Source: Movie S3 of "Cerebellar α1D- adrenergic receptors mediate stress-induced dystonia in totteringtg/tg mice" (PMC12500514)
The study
The authors use homozygous tottering mice, a Cacna1a (P/Q-type calcium channel) mutant model of episodic ataxia type 2 in which stress triggers attacks of dystonia, and test the role of cerebellar adrenergic receptors in these attacks.

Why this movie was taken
It is the saline (NaCl, vehicle) example of miniscope calcium imaging in an awake, freely moving tottering mouse; a companion movie shows a drug-injected mouse. Saline was given i.p. 30 min before a cage change used as the stressor. A title card labels the clip as calcium signals during dystonia. Left panel: grey-scale field, evidently the miniscope view through a prism lens in the cerebellar vermis, where Purkinje cells express the calcium sensor jGCaMP8m (brighter when calcium rises); it may be processed as ΔF/F0, not stated for the movie. Right panel: behaviour camera view of the mouse in the cage. Imaging was at 30 Hz, in 1 min videos at 5 min intervals; this clip's time within the session, playback speed and scale are not given.

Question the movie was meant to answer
What do calcium signals in the Purkinje cell field look like during this recording, and what is the mouse doing at the same time?

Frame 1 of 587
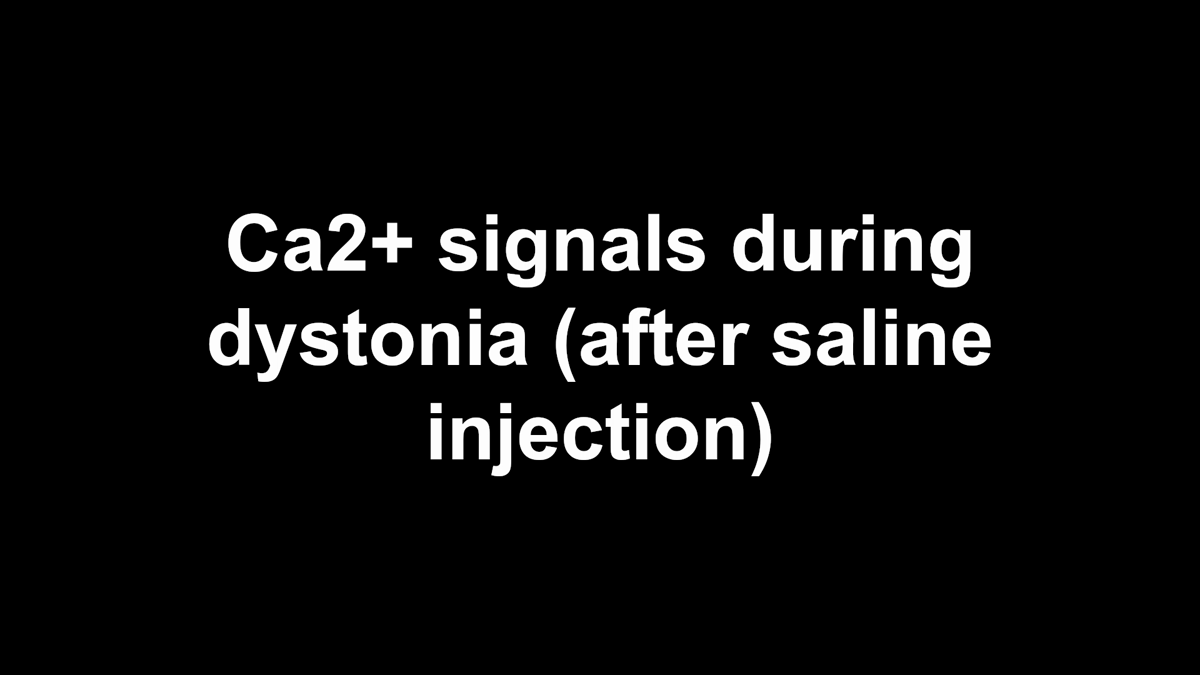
The system is the output layer of the cerebellar cortex in a tottering mouse. Purkinje cells in the vermis integrate parallel fibre and climbing fibre input and inhibit the cerebellar and vestibular nuclei, so the timing of their firing shapes posture and movement. P/Q-type channels carry much of the Purkinje cell calcium current and trigger release at many of their synapses. The tottering mutation reduces that current, and in earlier work on these mice it made Purkinje cell pacemaking irregular. Stress then tips the network into attacks; noradrenaline acting on cerebellar adrenergic receptors is a proposed link, and the one this study tests.

jGCaMP8m in the Purkinje cells reports calcium rises, which in such recordings come largely from climbing-fibre-driven dendritic spikes, with simple spike bursts and synaptic input probably adding to them. Saline leaves adrenergic signalling unblocked, so this animal shows what the cells and body do when the cage-change stress acts without drug.

No cells or animal are visible yet: the frame is a title card stating that the signals were recorded during dystonia after saline. The attack is therefore the authors' label for now, and neither Purkinje cell activity nor posture can be judged.

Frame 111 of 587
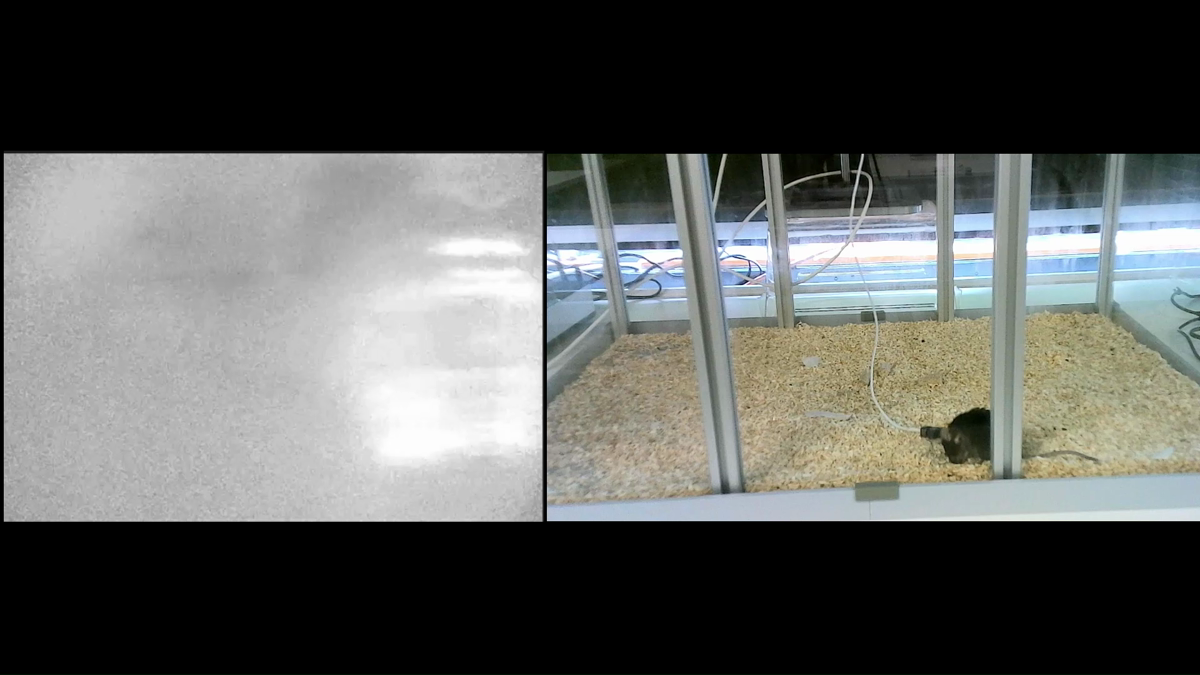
Purkinje cells in one part of the imaged vermis give a much stronger jGCaMP8m signal than the rest: several narrow, parallel bands and a broader patch are near saturation, while most of the field is an even grey. Purkinje dendrites are flat, parasagittal sheets, and neighbours in a strip share climbing fibre input from coupled olivary neurons, so strips of cells tend to light up together. The bands are probably dendrites or small groups of them with raised calcium, and the diffuse patch may be overlapping or out-of-focus dendrites. If the image is not ΔF/F0, uneven sensor expression or focus could give the same pattern, and one frame cannot show whether calcium is rising, sustained or falling.

The mouse is low on the bedding with a rounded back and its tail stretched out behind. This fits an attack but also a resting crouch, so dystonia still rests on the title, and a link between the bands and the posture is not yet shown.

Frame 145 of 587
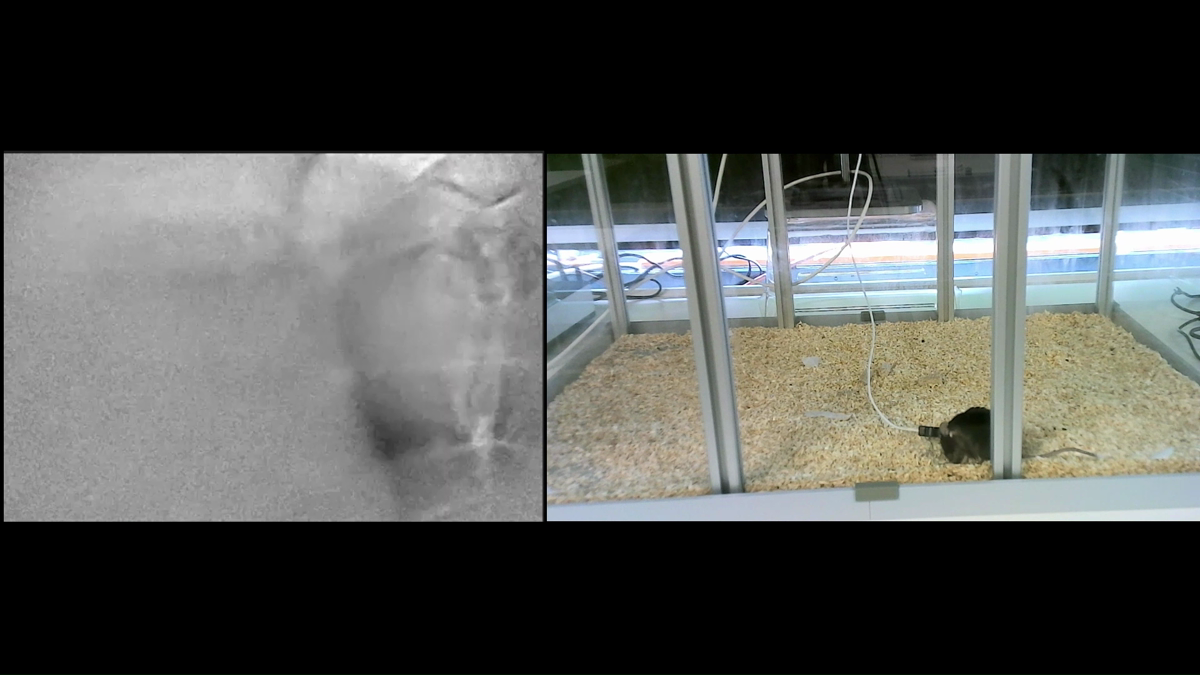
The Purkinje cells in this part of the vermis are going through large, repeated calcium swings. The earlier bands fade, a lower patch brightens, and then the lower and middle zones saturate almost completely twice, only three frames apart, with a clear dip between. Narrow upper bands follow the second surge before the signal collapses. Fixed differences in sensor expression therefore cannot explain the earlier bands. Two broad rises so close together fit repeated, shared climbing fibre input reaching many dendrites at once; simple spike bursts may add to them, and the spikes themselves are not resolved.

The lower zone then sinks below its surroundings over about four frames, and a branching, vessel-like outline appears inside it, lighter than the dark tissue, with paired light and dark edges above. This suggests a baseline-subtracted image in which vessels change less than the cells around them, or a slight focus shift, so the dark patch is not clear evidence of low calcium.

The mouse stays crouched in place with a rounded back and only slight shifts of the head and trunk, so these swings occur without locomotion; dystonic contractions are not clearly visible.

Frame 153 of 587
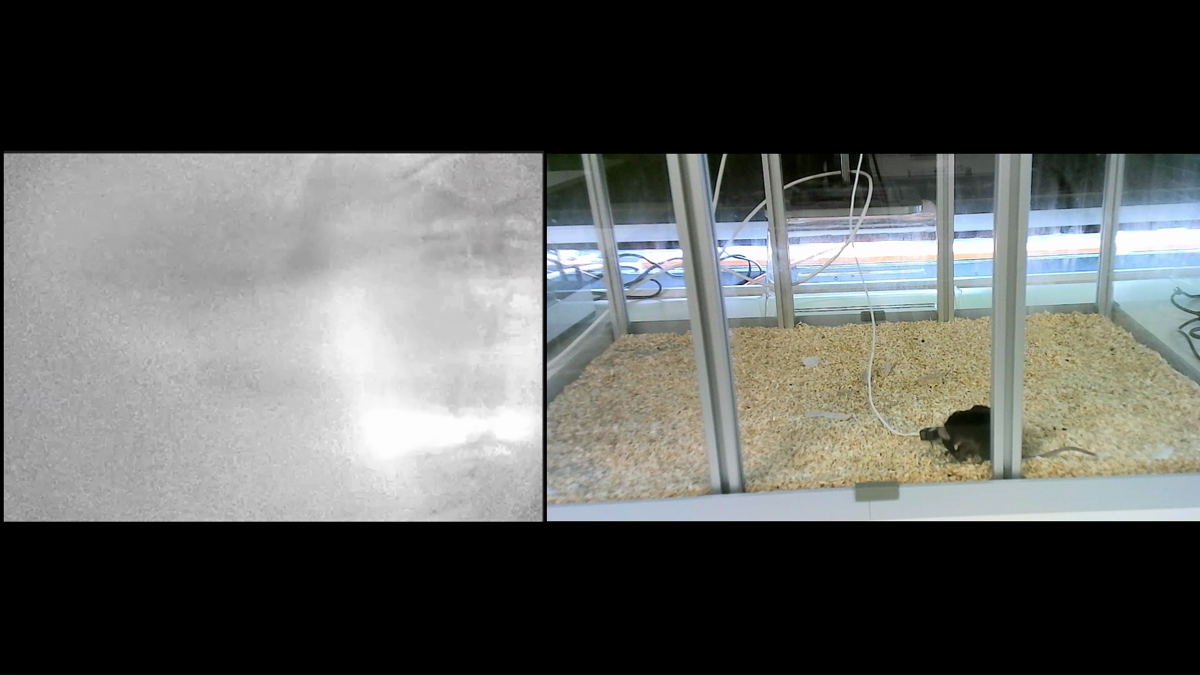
Purkinje cells in the active part of the vermis swing back from an apparent trough into another large jGCaMP8m surge. The dark patch first evens out to grey, small bright spots then appear at the region's edge, and within about two frames much of that edge and a broad band saturate. The signal is already retreating in this frame, unevenly: the edge fades while the lower band stays near maximum. A rise this abrupt across many dendrites fits synchronous climbing fibre input, and the lasting band may mark cells that fired more or later.

The surge largely fills the zone that was darkest before. The same strip may be cycling between high and low calcium, but tissue shifting across a baseline-subtracted boundary could also reverse the sign there. A dark, vessel-like line appearing just before the surge keeps movement in play.

The mouse stays crouched, with only a small change in head and trunk posture, so neither locomotion nor an obvious dystonic contraction accompanies this surge.

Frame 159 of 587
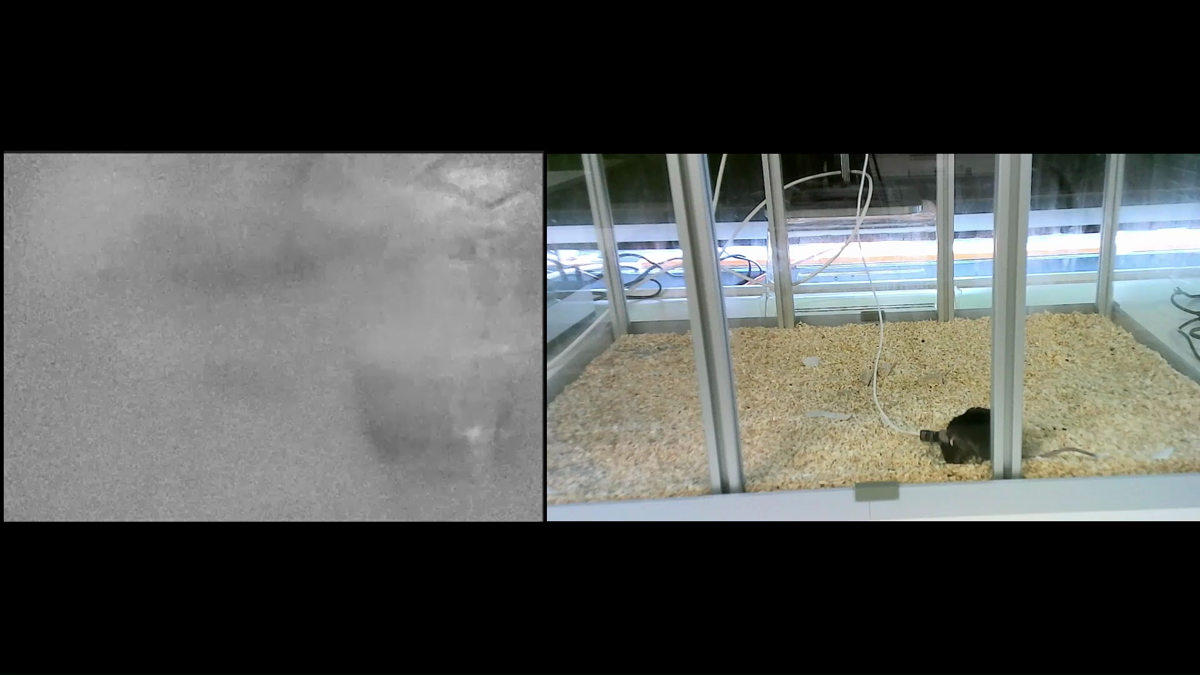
The Purkinje cells of the lower and middle zones finish their surge while a small group at the upper margin lights up in their place. The edge of the active region and then the lower band lose jGCaMP8m signal progressively over about three frames, and the upper margin stays bright for the next few. The graded fall fits calcium clearance, through pumps, buffers and sensor unbinding, once the shared input ends. The separate margin signal suggests that another set of cells receives its own input as the first falls quiet. The longer-lasting lower band now looks mainly like the most strongly activated part of its zone.

The dark patch behaves differently: it appears within a single frame after the surge had already decayed. It brings back the vessel-like outline and small bright spot of the previous trough in nearly the same positions, so the spot is probably a fixed structure such as a vessel crossing, not a dendrite firing. A large sideways tissue shift is therefore unlikely. A focus change, or a drop in the cells' baseline signal during a pause in firing, could each produce the patch.

The mouse remains crouched, with only a slight head and forebody adjustment and no clear dystonic contraction.

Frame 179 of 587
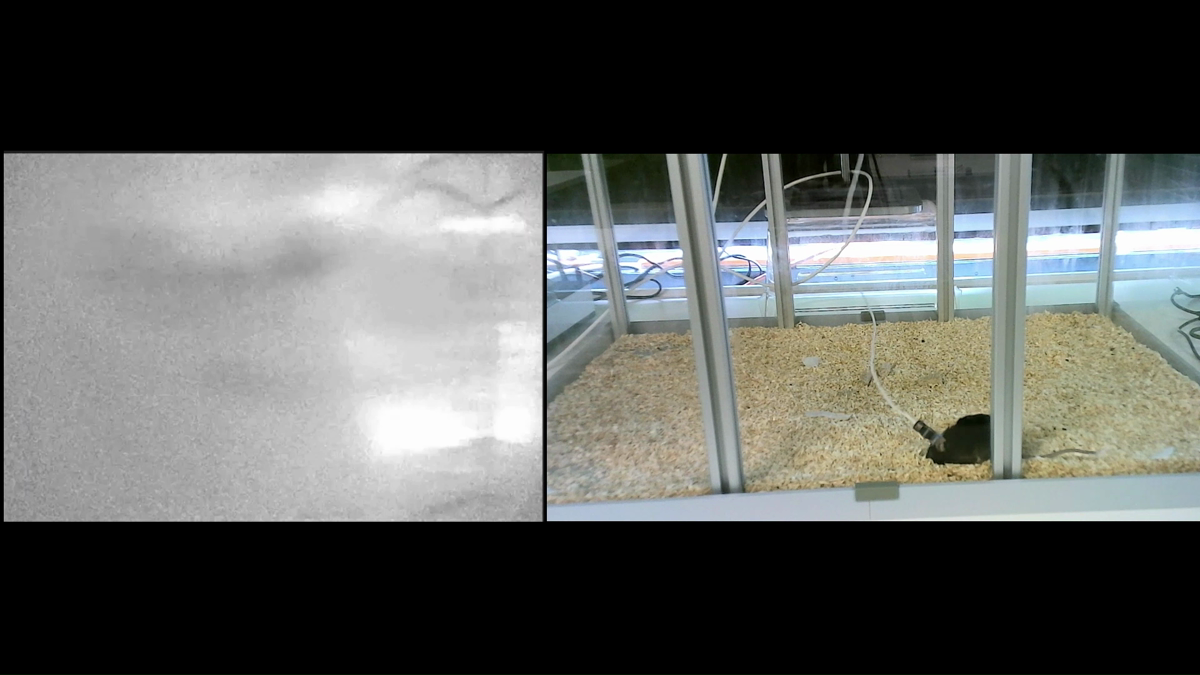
The Purkinje cells in the active vermis now fire zone by zone, and the upper and lower zones exchange activity several times. As the trough deepens, a strip in the middle zone stays lit. The upper and middle cells then brighten, a narrow lower band flashes and fades within about three frames, and the upper zone saturates. A moderate lower rise follows, then a larger surge of the upper zone and upper margin that stops at a straight border while the lower zone stays near baseline. Two frames later almost the whole lower zone saturates as the upper signal fades, and by this frame the lower surge is already contracting.

This alternation along a border parallel to the bands fits neighbouring microzones driven by different groups of olivary neurons, each synchronous within itself. Movement alone would not easily light one side of such a border and then the other, though focus may still shape the dark trough. The lower band is therefore probably a distinct group, not just the strongest part of one zone as I suggested. The field-wide brightening may be scattered fluorescence or diffuse activity.

The mouse tips its head down step by step, shown by the tilting miniscope, and holds a low crouch without walking or clear dystonic contraction.

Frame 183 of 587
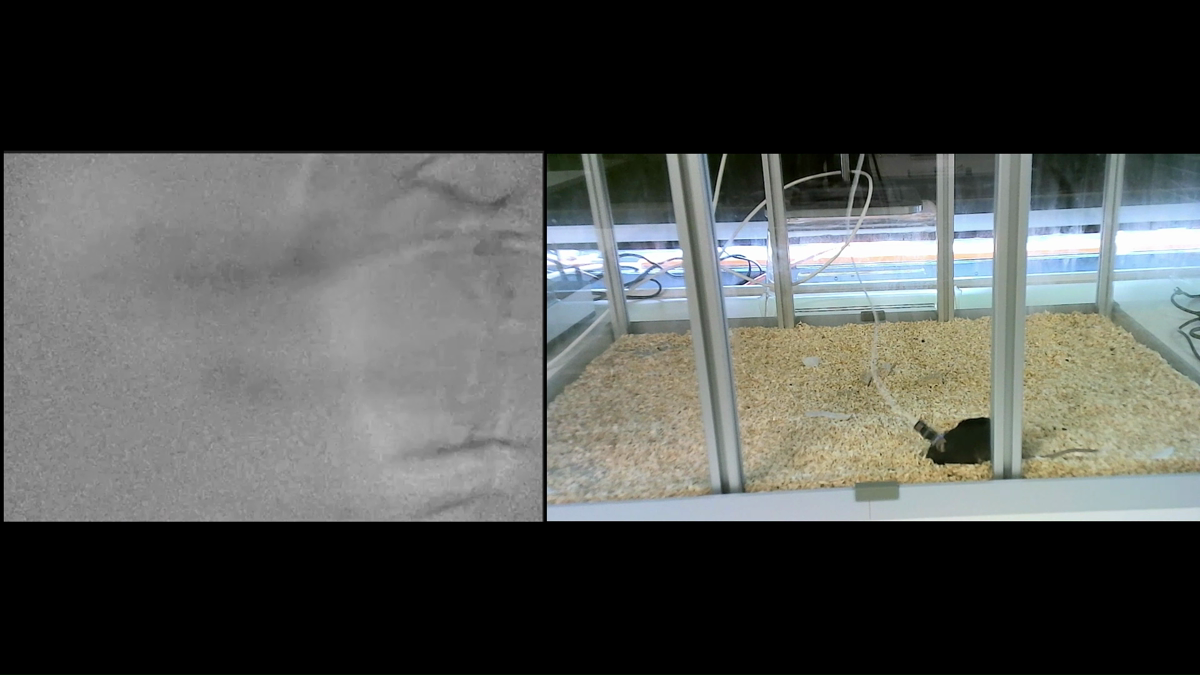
The Purkinje cells stop surging and the whole active region relaxes to near baseline, so the synchronous input has probably ended and calcium is being cleared. jGCaMP8m signal falls most in the first frame, then more slowly. The lower zone dims from saturation at once, while a narrow upper band stays bright a frame or so longer before fading. That small group may have fired again or later, or its near-saturated display may hide a higher peak.

The field-wide brightening fades along with the zones, which favours scattered or out-of-focus fluorescence from the active cells over a separate diffuse activity, although shared input could do the same. As the signal drops, vessel-like lines sharpen and a curved edge with paired light and dark sides appears, pointing to a slight tissue shift. No deep, sharply bounded trough follows in the lower zone, so such a trough is not an obligatory sequel to each surge.

The mouse holds its crouch, its back settling slightly at most, with no clear dystonic contraction as calcium falls.

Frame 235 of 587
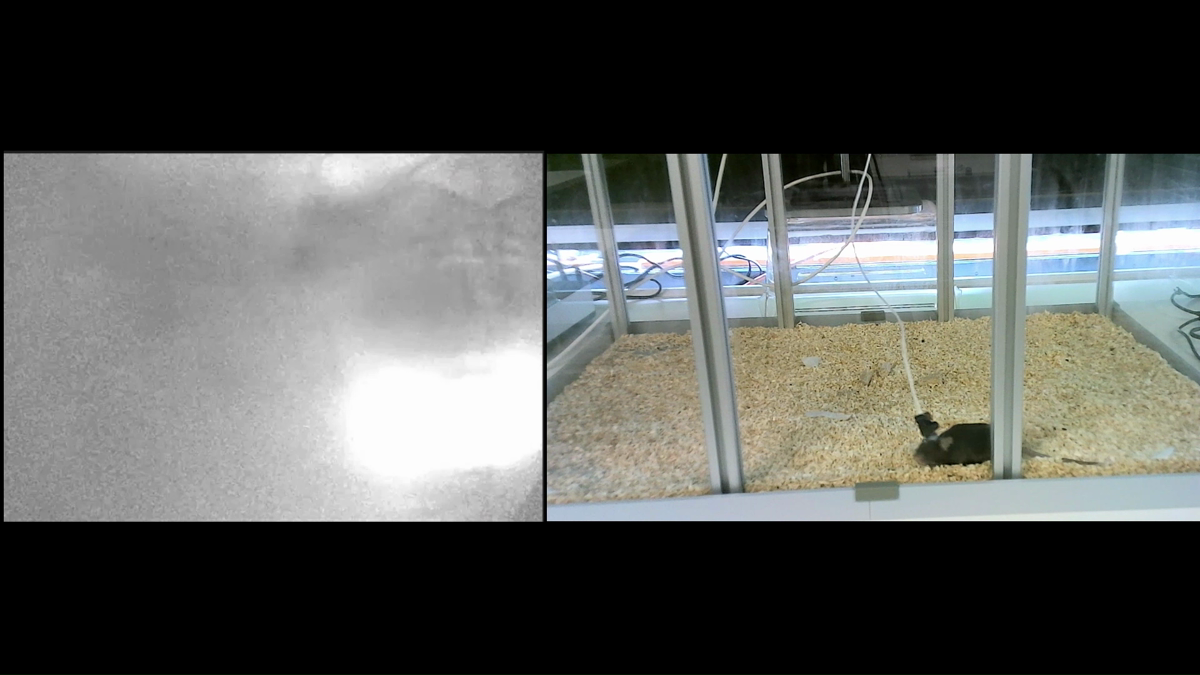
The Purkinje cells of the lower zone fire again and again across this interval, and the latest surge fills almost the whole zone. A first surge comes within a few frames. After a dark spell, weaker jGCaMP8m rises appear in several zones, and then three more strong lower surges follow before the one in this frame. Between them the upper zone and its margin brighten strongly, once reaching far beyond the active region. In this frame the middle zone stays near baseline while the lower one saturates. Repeated surges that respect the same border fit a microzone receiving successive synchronous climbing fibre inputs, with the upper cells driven separately. Simple spike bursts could contribute, since tottering Purkinje cells shift to burst firing during attacks (PMC6177005). The last surge is comparable in extent to earlier ones, and saturation hides its true height. The wider glow is probably scattered light.

A trough appears in the lower zone as the mouse raises its head. Posture may therefore alter focus or brain position, although quieter cells could also look dark.

The mouse lifts its nose and flattens its trunk for a time, then lowers and turns its head with a hunched back, staying in place. No limb contraction is visible, although the post hides its hindquarters.

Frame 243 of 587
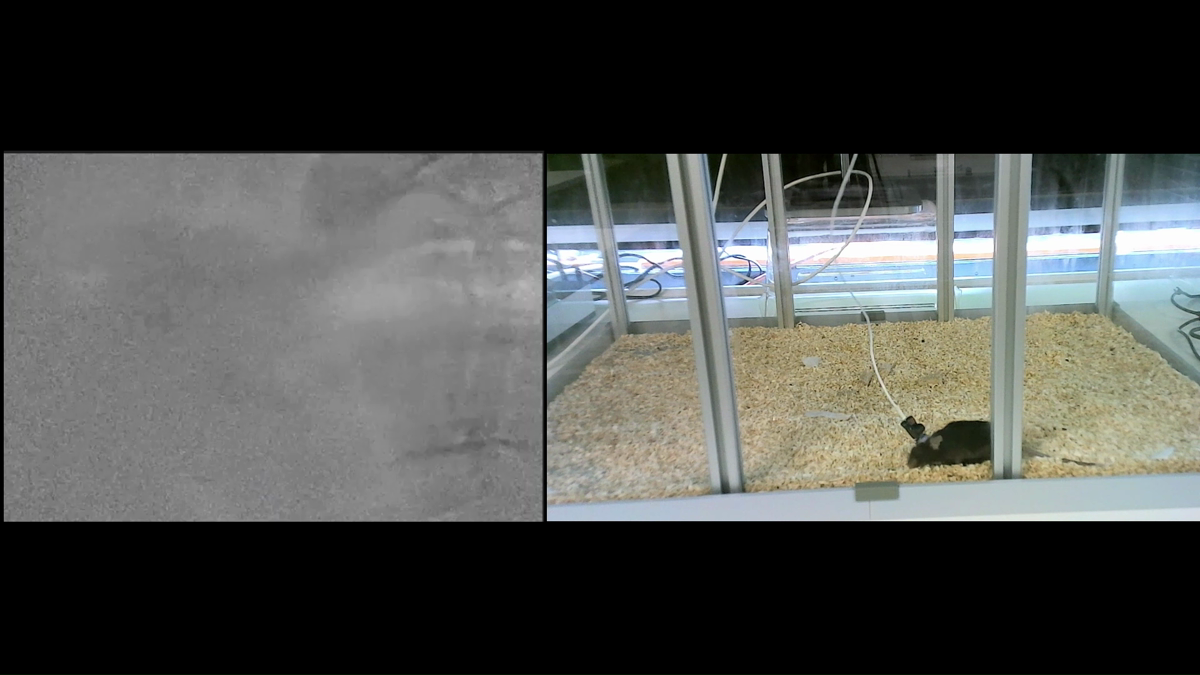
The Purkinje cells hand activity from the lower zone to an upper group, then both return towards baseline. The lower jGCaMP8m surge shrinks over about four frames to narrow bands, which dim further as the upper group abruptly saturates. The cells between them stay comparatively quiet, so this looks like separate microzones recruited in turn by climbing fibre input, not one wave crossing the tissue. The upper signal is gone within about two frames, faster than the lower surge faded. The lower cells may have taken on more calcium or received repeated input, though saturation hides the true peaks. The wider field brightens and dims with the upper group, again fitting scattered light. A faint band then returns above the lower zone, too weak to call another surge.

The mouse lowers and extends its head as the lower surge decays, and ends low with a rounded back. A vessel-like line sharpens during this adjustment, so tissue movement may contribute to the signal. The mouse stays in place without a clear dystonic contraction.

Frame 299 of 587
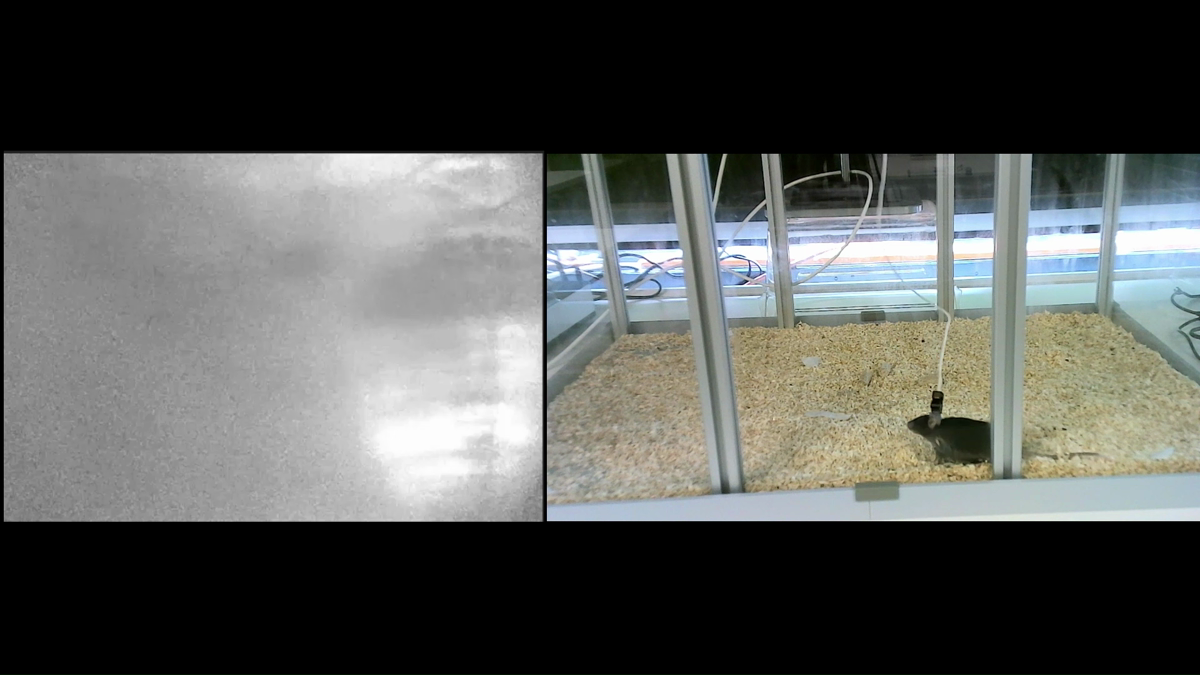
The mouse now shows its first clear abnormal limb posture: it arches its back with the nose on the bedding and lifts a hind foot off the floor against its flank. It then swings the foot down and leaves it planted with the toes splayed. It does not turn to groom the flank, so this fits a dystonic contraction; tottering attacks are known to begin in the hindlimbs (PMC10554815), although a brief scratch cannot be excluded for the lift alone. It later flattens its trunk and raises its head.

The Purkinje cells give a moderate lower rise and then a strong upper one around the lift. The lower zone is below baseline through most of the period that follows, interrupted by one moderate rise. A large upper surge comes next, then weaker activity in fine bands, and finally the lower zone and upper margin surge together across a quieter strip, with the mouse's head up. That lower surge saturates a smaller area than the last one. Separate groups can therefore be co-active, perhaps through linked olivary input.

The lower trough persists across several postures and often runs parallel to the bands, so movement alone explains it poorly. If the baseline includes active periods, the most active zone would look dark whenever it rests; reduced firing or a focus shift remains possible. The limb posture and the surge do not coincide, so one does not simply drive the other.

